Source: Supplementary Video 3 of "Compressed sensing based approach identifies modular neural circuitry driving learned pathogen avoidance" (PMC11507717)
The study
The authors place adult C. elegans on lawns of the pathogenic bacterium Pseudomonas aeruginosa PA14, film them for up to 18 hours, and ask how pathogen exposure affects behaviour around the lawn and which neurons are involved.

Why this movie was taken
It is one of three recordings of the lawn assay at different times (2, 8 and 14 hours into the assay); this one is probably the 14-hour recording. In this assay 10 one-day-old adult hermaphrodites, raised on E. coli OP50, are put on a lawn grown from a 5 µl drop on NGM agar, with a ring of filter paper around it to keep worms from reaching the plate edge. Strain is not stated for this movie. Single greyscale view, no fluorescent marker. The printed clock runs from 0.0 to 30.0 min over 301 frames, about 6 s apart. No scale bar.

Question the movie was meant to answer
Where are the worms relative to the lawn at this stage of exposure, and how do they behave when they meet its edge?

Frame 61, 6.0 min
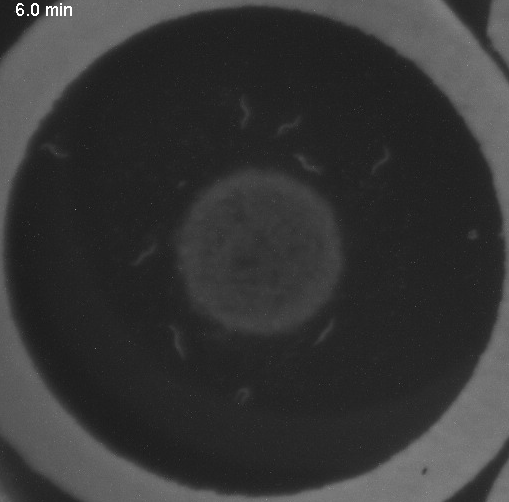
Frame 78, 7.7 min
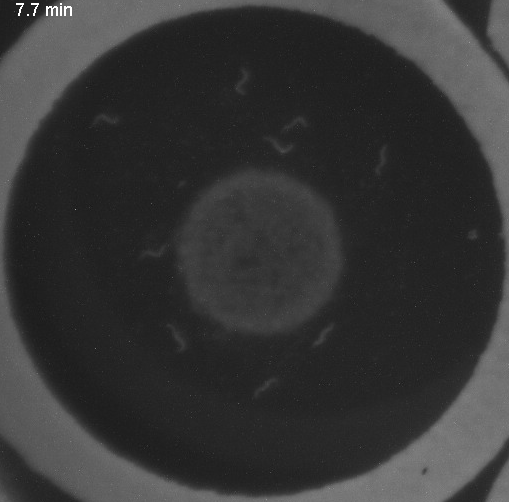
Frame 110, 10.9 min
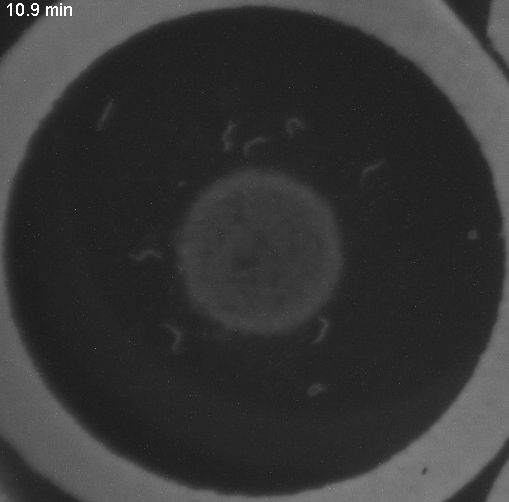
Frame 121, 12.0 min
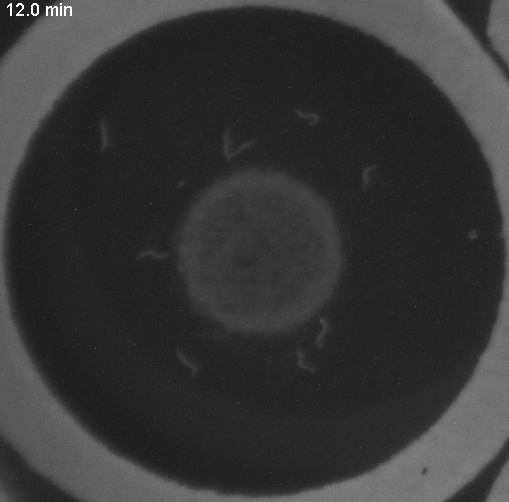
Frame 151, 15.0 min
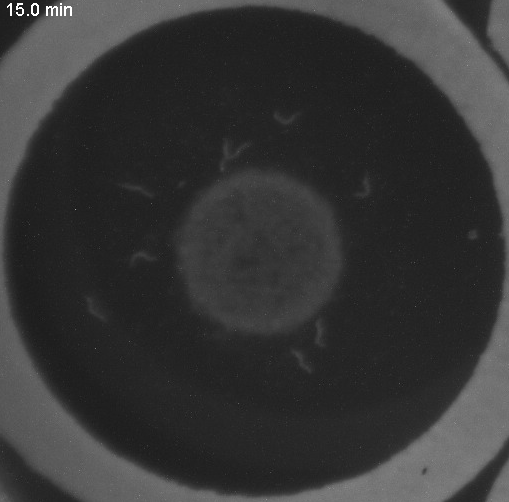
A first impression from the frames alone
One worm holds a minutes-long standoff, pointing at the lawn from just outside it. Seen: after running in by 5.6 min, the left worm stays about radial to the lawn, with its near tip a fraction of a body length short of the margin, until about 22 min. It advances, withdraws and curls briefly but returns to much the same place (6.0, 9.4, 12.0, 17.5, 19.7, 21.4 min). A worm at lower right does something similar for minutes (about 10-16 min). Avoidance is usually scored as on or off the lawn, and this is neither dispersal nor entry. Inference: attraction and repulsion may balance at a set distance. The worm might also be feeding on a film of bacteria too thin to see, so the visible margin may not be the margin it senses.

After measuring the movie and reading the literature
Worms stall beside the harmful bacterial lawn
In one movie, a worm that came back to a harmful bacterial lawn stood for about 17 minutes with its nose towards the edge, almost touching now and then but not going in; the source paper already reports this as stalled re-entry.

What cannot be tested comes first: these movies hold no unexposed or OP50 worms, so the cause of the wait cannot be established from them. They appear to show a single plate.

The wait itself is real, for the one worm described. It runs straight in during frames 51-57, leading end first, and stays close for about 17 minutes (frames 56-226). Its body is within 30 degrees of radial in 88% of frames, against 34% for the same postures spun at random. Its closest point is typically 11 pixels, about 0.3 body length, from the half-height margin. It is not a strict no-contact standoff: the gap is 4 pixels or less in 8 of 166 frames and 10 or less in 60, while the dim skirt of the lawn extends about 9 pixels. The lower-right worm lingers but lies mostly side-on, no more radial than chance at 10-16 minutes. Seven of 17 long tracks linger, so this worm is not unique.

Free roaming does not explain it: walkers built from distant movement keep to its band in 1-2% of runs. Walkers built from near-lawn movement keep to it in 41-57%, so slow movement is a large part of the account, though that test includes the worm itself. Pointing at the lawn is not special to the edge either, since worms 32-36 pixels out do it as well. A balance held at one distance is not supported; the nose ranges over 8-28 pixels. Feeding on a film too faint to see remains possible; the texture test found nothing but was weak.

The source paper reports the behaviour as a main result, with returning worms stalling at the edge and a mean latency of 36.7 minutes after 12 hours. It pictures the stall in Fig. 1C, plots distance in Figs 1F and 2H, and draws edge tracks in Fig. S8C. Its fresh-lawn assay supports a changed internal state. Against a purely PA14 account, some latencies in Fig. S1C, which the text assigns to OP50, also reach tens of minutes. At 14 hours two entries are still seen.

One remainder was checked again and shrank. Waiting worms touch the lawn in 3 of 4 tracks at 8 hours and 0 of 7 at 14 hours, but the difference nearly vanishes once worms partly on the lawn are excluded. No new biology is claimed. What the movie adds is a nose-gap and orientation measurement of a published behaviour.

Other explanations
(1) Attraction and repulsion balanced at a set distance without contact: 0.1. For: typical gap 0.3 body length, radial posture. Against: near-touches, variable gap, skirt entries. Untested: no chemical measurement. 
(2) Generally low movement of sick worms: contributes, about 0.35; 0.15 as the whole cause. For: worms about 35 px out are also confined (radius of gyration 8-10.5); near-lawn walkers hold the band in 41-57% of runs (partly circular, includes this worm). Against: confinement weakens with distance (rho 0.54, windows not independent); near-lawn walkers match the 5.4 px confinement in only 0.7-4% of runs; does not explain pointing. But worms 32-36 px out also point radially in 57-82% of frames, so pointing is not special to the edge. 
(3) Feeding on unseen film or smeared patches: 0.15. For: off-lawn texture SD rises 0.70 at 2 h, 0.86-0.95 at 8 h, 1.25-1.27 at 14 h (the clip lengths differ); skirt to about 9 px; faint patch by the worm. Against: worms not on brighter texture than rotated copies (rank 20/69), but shared sensor pattern makes that test weak and it was given no positive control. 
(4) Detection artefact: under 0.02; visible by eye.

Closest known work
PMC11507717 (opened, source) is nearest: same assay and same stall; it defines the stall from contact and plots centre of mass. What is left as new is only a nose-gap and orientation measurement on one worm. 
PMC12890250 (opened, passages): eLife version, same wording and videos. 
PMC9548130 (opened, passages): worms trained on P. aeruginosa reverse from drops of it; a short reflex, not a wait at a lawn. 
PMC12422737 (opened, passages): accept-reject choices at dilute OP50 patches; no pathogen and, in the passages read, no long stall. 
PMC6066330 (opened, passages): PA14 avoidance scored as lawn occupancy at 8 h; no edge waiting in the passages read. 
PMC11063628 (search summary only): AVK and FLP-1 in PA14 avoidance.

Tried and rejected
Outward shift of the stall from 8 h to 14 h: mostly lost when partly on-lawn worms are removed. Satellite-patch feeding: no excess over rotation null, weak test. Regular advance-withdraw rhythm: slow drift dominates (8.3 min, 37% of power), no clear period. Uniqueness of the left worm: rejected, 7 of 17 tracks. Pointing as edge-specific: not supported, worms 32-36 px out do it too. Radial pointing at 8 h: not seen automatically (14-26% within 30 deg below 20 px), though bodies cut by the lawn mask bias this. Identity of the worm back at left at frames 266-301 is uncertain.

